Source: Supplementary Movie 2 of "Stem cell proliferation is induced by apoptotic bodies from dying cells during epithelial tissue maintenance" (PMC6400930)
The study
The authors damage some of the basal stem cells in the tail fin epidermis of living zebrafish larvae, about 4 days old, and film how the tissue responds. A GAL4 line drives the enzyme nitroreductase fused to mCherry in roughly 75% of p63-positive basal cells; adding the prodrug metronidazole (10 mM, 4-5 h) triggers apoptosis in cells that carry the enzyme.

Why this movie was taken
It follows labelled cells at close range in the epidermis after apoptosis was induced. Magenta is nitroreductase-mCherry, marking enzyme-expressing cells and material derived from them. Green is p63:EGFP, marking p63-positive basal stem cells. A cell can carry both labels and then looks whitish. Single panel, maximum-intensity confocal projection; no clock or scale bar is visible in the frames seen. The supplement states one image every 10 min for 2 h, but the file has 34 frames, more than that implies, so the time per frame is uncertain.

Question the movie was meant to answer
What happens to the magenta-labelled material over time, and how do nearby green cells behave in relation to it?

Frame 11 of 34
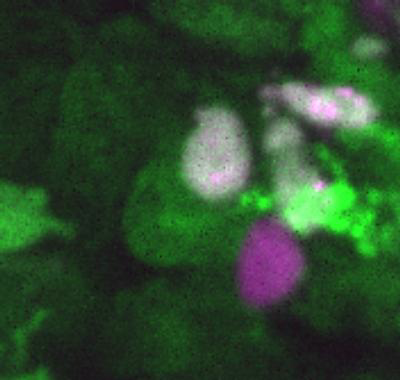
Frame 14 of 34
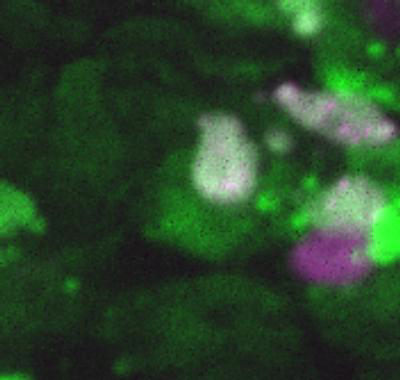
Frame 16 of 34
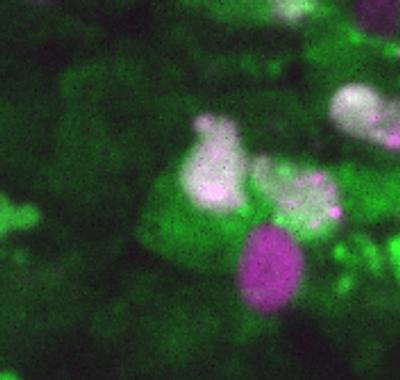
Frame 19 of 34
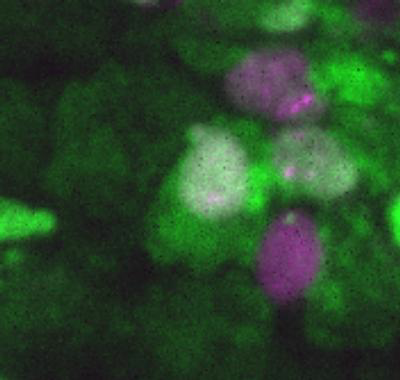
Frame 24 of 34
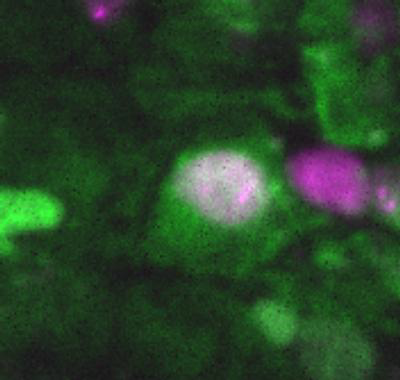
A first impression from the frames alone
A dying cell plumps up while losing EGFP but keeping most of its mCherry. The cell is a thin spindle through frame 13, shows a rounded bright part by frame 16, and is a plump oval with little EGFP by frames 18-20. No EGFP host visibly surrounds it. Plumping coinciding with selective loss suggests permeabilisation: EGFP is small, whereas the nitroreductase-mCherry fusion is larger and nitroreductase is normally dimeric, so a limited-size pore or partial leak could separate them. Cytosolic acidification is an alternative, because EGFP is more acid-sensitive than mCherry. If true, the label ratio would report death stage rather than enzyme expression history.

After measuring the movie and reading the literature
Dying cell remnant turns from white to magenta
In one movie, one dead-cell remnant in zebrafish skin that carried green and red proteins lost most of its green glow within a few frames while keeping most of its red; acid dimming of the green protein is the simplest cause, but leakage was not tested and cannot be excluded.

The cause could not be tested: these are projections with no acid sensor, death dye or phagocyte label, and the other three movies lack the label pair in one dying cell. What can be said concerns 1 of 3 double-labelled dead bodies in one movie.

The upper body starts as a tapered teardrop, thins to a spindle by frames 7-13, and becomes an oval. Its green falls from 176 at frame 13 and 165 at frame 16 to 73-90 at frames 19-20, approaching the 52-59 floor of the magenta-only lower body, while the left double-labelled body stays at 180-188. Net integrated EGFP at frames 19-20 is 0.24-0.44 of frame 13 across four segmentation thresholds; integrated mCherry is 0.84-1.08, or 0.80-1.03 corrected by the left body. The early EGFP stops at the body's edge in 12 of 12 sectors, so it is not an overlying cell. The left body and the middle body, until it is lost after frame 20, keep EGFP.

Plumping is less secure. Area rises 1.21-1.34-fold from frame 13 with fixed thresholds and 1.72-1.77-fold at half-maximum; against frames 3-5 the range is 1.01-1.18 or 1.5-1.6. Turning of a flat body could look the same. Area jumps at frame 14, before integrated EGFP falls, so the two events do not coincide, although that order also suits swelling before leakage. The border cuts frames 14-18. I treat spindle and oval as one body because puncta stay at the same end and the authors' Fig. 3 arrowheads link them. After frame 20 identity is weak.

EGFP fading with mCherry spared is the known signature of a corpse in acid. Macrophages take up corpses of similar size in this tissue and are unlabelled here, and a green cell abuts the body at frames 17-20. Against this, the left body, called engulfed by the authors, stays bright, and no enclosing host is resolved. A size-limited leak fits the retained mCherry total; size-dependent efflux is reported in secondary necrosis, but independent of gasdermin E, and far-gone cells lost nearly all sizes. I put acidification at 45%, leak 30%, identity or geometry 20%, proteolysis 5%.

Fig. 3a-b shows the two colours without comment, and the authors told a reviewer that lysis could not be tracked. The nearest opened paper is epHero; what remains new is one case in another tissue. The useful caution is limited: in this movie, a magenta-only body need not come from a cell that lacked EGFP.

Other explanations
1. Permeabilisation with size-limited leak (first reader), about 30%, not tested. For: integrated mCherry nearly kept while mean red falls about a third (117 to 74-76), as swelling would give; area rises before EGFP falls, in the order expected if swelling comes first; half-maximum area is 1.5-1.6x even the early frames. Size-dependent dextran efflux is reported in secondary necrosis, though independent of gasdermin E. Against: with fixed thresholds the body ends only 1.01-1.18x its frame 3-5 size; in that study cells strongly positive for the death dye lost nearly all dextran of every size, so lasting separation needs a narrow pore.

2. Identity or geometry, about 20%. A second body could slide in at the border during frames 14-18, or a flattened body could turn face-on. Against exchange: no frame lacks the body, its mCherry puncta stay at the right/lower-right end, and the authors' arrowheads link the upper body of Fig. 3a to the magenta body of 3b. Turning could explain shape, not colour. After frame 20 identity is weak: three bodies become two.

3. EGFP proteolysis with mCherry spared, about 5%, not tested.

4. Bleaching, display scaling or bleed-through: rejected by the left and lower bodies in the same frames.

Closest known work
NEAREST: PMC11024195 (epHero, opened). Same: apoptotic cells carrying mCherry and eGFP lose eGFP and keep mCherry in acid phagosomes. Different: a fused tandem in cultured cells and mice, with acidification tested by inhibitors. Left as new: only that the same two-colour change is seen in one body in zebrafish epidermis with separate EGFP and nitroreductase-mCherry, after a rise in projected area, with cause untested.

PMC7612538 (CharON, opened): GFP quenches in corpses in Drosophila phagolysosomes; other organism, red acid sensor.

PMC8720079 (opened): size-dependent dextran efflux in secondary necrosis, not dependent on GSDME; closest to the leak reading, cultured cells.

PMC4922577 (opened): epithelial cells acidify engulfed material in fly ovary; no dual-labelled corpse.

Not opened, abstract openings only: PMC10657445, PMC13522565.

PMC6400930 is the source (opened).

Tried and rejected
Bleaching/display change (controls flat). Overlying EGFP cell as source of the spindle's green (12/12 sectors). Threshold artefact: four thresholds keep EGFP loss and mCherry retention, but fold-swelling does not hold (1.01-1.18 versus 1.5-1.6 over frames 3-5), so my first statement that it is only 12-16% larger is withdrawn. The lowest threshold merged the body with a neighbour at frame 3 (area 10857), so that value is excluded. Middle body as a second example: lost at frames 20-21, not counted. Frame 24-27 magenta body as end stage: smooth mCherry (texture 0.049-0.053) matches the lower body (0.043-0.066), not the upper at 18-23 (0.069-0.116); which body the host takes in at frame 28 stays open.

